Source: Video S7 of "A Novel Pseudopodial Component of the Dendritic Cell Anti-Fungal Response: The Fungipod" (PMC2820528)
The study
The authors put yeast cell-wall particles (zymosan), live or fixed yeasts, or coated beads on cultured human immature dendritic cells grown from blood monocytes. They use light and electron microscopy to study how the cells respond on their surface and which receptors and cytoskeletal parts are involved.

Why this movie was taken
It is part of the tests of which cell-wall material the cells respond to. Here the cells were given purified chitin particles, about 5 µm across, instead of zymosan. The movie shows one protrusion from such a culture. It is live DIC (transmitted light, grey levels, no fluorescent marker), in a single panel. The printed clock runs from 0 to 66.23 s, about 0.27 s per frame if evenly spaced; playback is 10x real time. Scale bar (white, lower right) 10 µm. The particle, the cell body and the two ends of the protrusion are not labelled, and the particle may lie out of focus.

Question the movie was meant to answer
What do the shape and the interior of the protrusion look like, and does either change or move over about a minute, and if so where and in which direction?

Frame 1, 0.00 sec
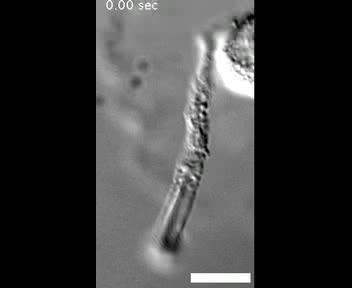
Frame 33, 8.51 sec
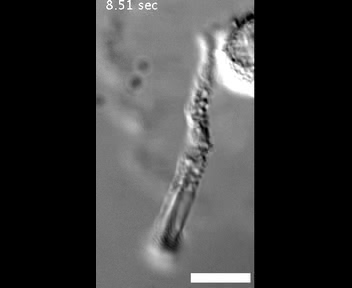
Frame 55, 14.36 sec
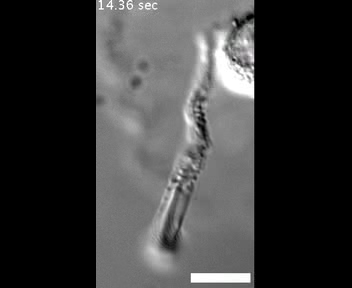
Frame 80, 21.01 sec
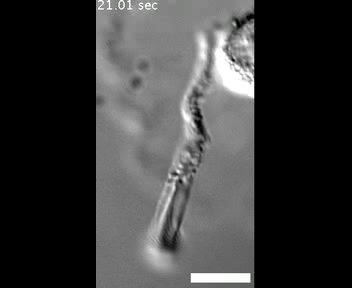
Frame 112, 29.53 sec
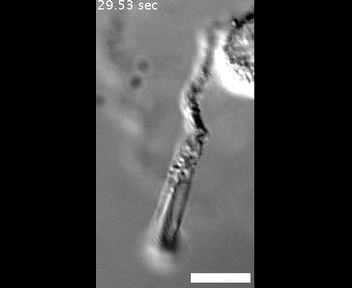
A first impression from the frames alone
The compressed segment gets narrower, not fatter, suggesting a ribbon turned edge-on. Seen: this segment shortens and tilts, yet its projected width perpendicular to its own axis falls from roughly 3.5-4 µm at the start to about 2.5 µm from 34 s on (rough estimates from the close-ups). A round column of constant volume should thicken when shortened. Inference: the shaft here may be a flattened sheet or folded ribbon that rotates about its long axis, so it is seen more edge-on. Alternatively it may lose volume toward the narrow end, or thicken along the optical axis. This gives an independent clue for twist, which bending alone does not.

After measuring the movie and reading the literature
Protrusion thins while moving toward the cell
In one protrusion that a human dendritic cell makes against a chitin particle, a moving stretch gets about a fifth thinner in a minute, but the stretches beside it thin by a similar amount, the paper already describes a taper toward the cell, and this movie cannot tell whether a flat ribbon is turning edge-on.

The protrusion is a fungipod, an actin-filled shaft between a dendritic cell and a chitin particle. The first reader saw a stretch between a side spur and a bend become thinner while it shortened, and proposed a flat ribbon turning edge-on.

First, what did not work. I tried to test the ribbon by integrating the DIC shading, since an edge-on ribbon should give a longer light path. An initial version spoke against the ribbon. On checking, the same measure changed strongly on the smooth distal shaft, whose outline does not narrow, and a line-by-line version gave nearly conserved optical area at one plausible shear angle. That evidence is withdrawn. A proper test needs z-stacks of membrane or actin over time, which do not exist for this movie.

What is seen, in one protrusion: edge-to-edge width falls from 4.48 to 3.51 µm, or 19-23% at three thresholds. Drift is at most half a pixel. The segment tilts from about -5 to +29 degrees.

Two points weaken the reader's argument. Both flanking stretches narrow as well, by 15-30% depending on threshold, so the thinning is not special to the segment. Shortening is also uncertain: landmark distance falls 16% and centreline arc 29%, but axis-projected length is nearly unchanged, and the two halves of the segment move at nearly the same speed. A column of constant volume would then hardly need to fatten.

The simplest reading is taper and compaction of material carried toward the cell. The paper describes fungipods tapering into a convoluted proximal part, with F-actin tapering from the contact. Some results go against a pure taper: at one fixed height the width drops and then recovers as new material arrives, and in the zymosan fungipod of Video S4 only 3 of 7 tracked start points thin, while 2 widen and 2 stay the same.

The ribbon remains possible. The paper shows occasional ribbon-like fungipods and reports rotation about the long axis, kinking and supercoiling. A loose side fold being drawn in is also possible. The stills and tables for this experiment (Fig 5G, Fig S4) give no cross-section. Twist in actin protrusions is known from filopodia.

So the narrowing is real and modest, most of its ingredients are in the source paper, and its cause is untested. What is left as new is only the narrowing of a moving segment followed in time, in one fungipod.

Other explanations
1. Flat ribbon turning edge-on (reader), about 20%. For: the paper shows occasional ribbon-like distal fungipods and reports axial rotation; the early integrated profile is broad with a double step and the later one single; in the line-by-line DIC analysis the integrated peak rises 20% and area falls only 4-5% at 30 degree shear, close to conserved. Against: both flanks narrow alike; the mean-profile forward model predicts +219/-225 grey levels against +101/-118 seen, but this model failed its control and is not counted; distal granule streaks hold their lateral offset by eye, which does not test the segment itself.
2. Loose fold or side flap (the spur) drawn in, about 15%. For: early double-stepped profile and a spur edge that smooths out. Against: no direct view of a fold.
3. DIC angle or focus effect on visible edges, about 10%. For: the segment tilts and contrast rises; the failed control shows that DIC profiles shift without an outline change. Against: rising contrast should widen a thresholded outline; the fall holds at three thresholds.
4. Volume loss or thickening along the optical axis, about 10%; no valid measurement either way. Area change in frames 1-125 ranges from -4% to -36% with method and shear angle.
Separately, the premise is weak: axis-projected length hardly changes, so a constant-volume column need not fatten.

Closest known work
PMC2820528 (source, opened in passages): nearest. Same: taper, ribbon forms, axial rotation, kinking, supercoiling, rearward flow. Different: no narrowing of one moving segment followed over time; that small descriptive item is all that is left as new.
PMC8960877 (opened in passages): filopodia spin and buckle from twist in the actin shaft. Same: twist and helical buckling in an actin protrusion. Different: 100-300 nm wide, no width-based evidence in the passages read.
PMC3891563 (not opened, search hit): comet-tail geometry in baculovirus; lead only. PMC5614560 (not opened, search hit): lamellar neutrophil pseudopods; lead only.

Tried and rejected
DIC integration and forward model: rejected after its negative control failed (steady-outline shaft, profile width 2.68 to 1.16 µm, area 14432 to 10562 to 12017). Line-by-line version: area change between frames 1-25 and 101-125 is -4 to -5% at 30, -14 to -15% at 45 and -29% at 60 degree shear, so no firm mass loss. Frames after 125 are clipped. Straightened width map noisy, with gaps in the smooth shaft. First S4 width run hit its search cap and was redone. The identifier PMC1001765 in my first draft was an error and is withdrawn.

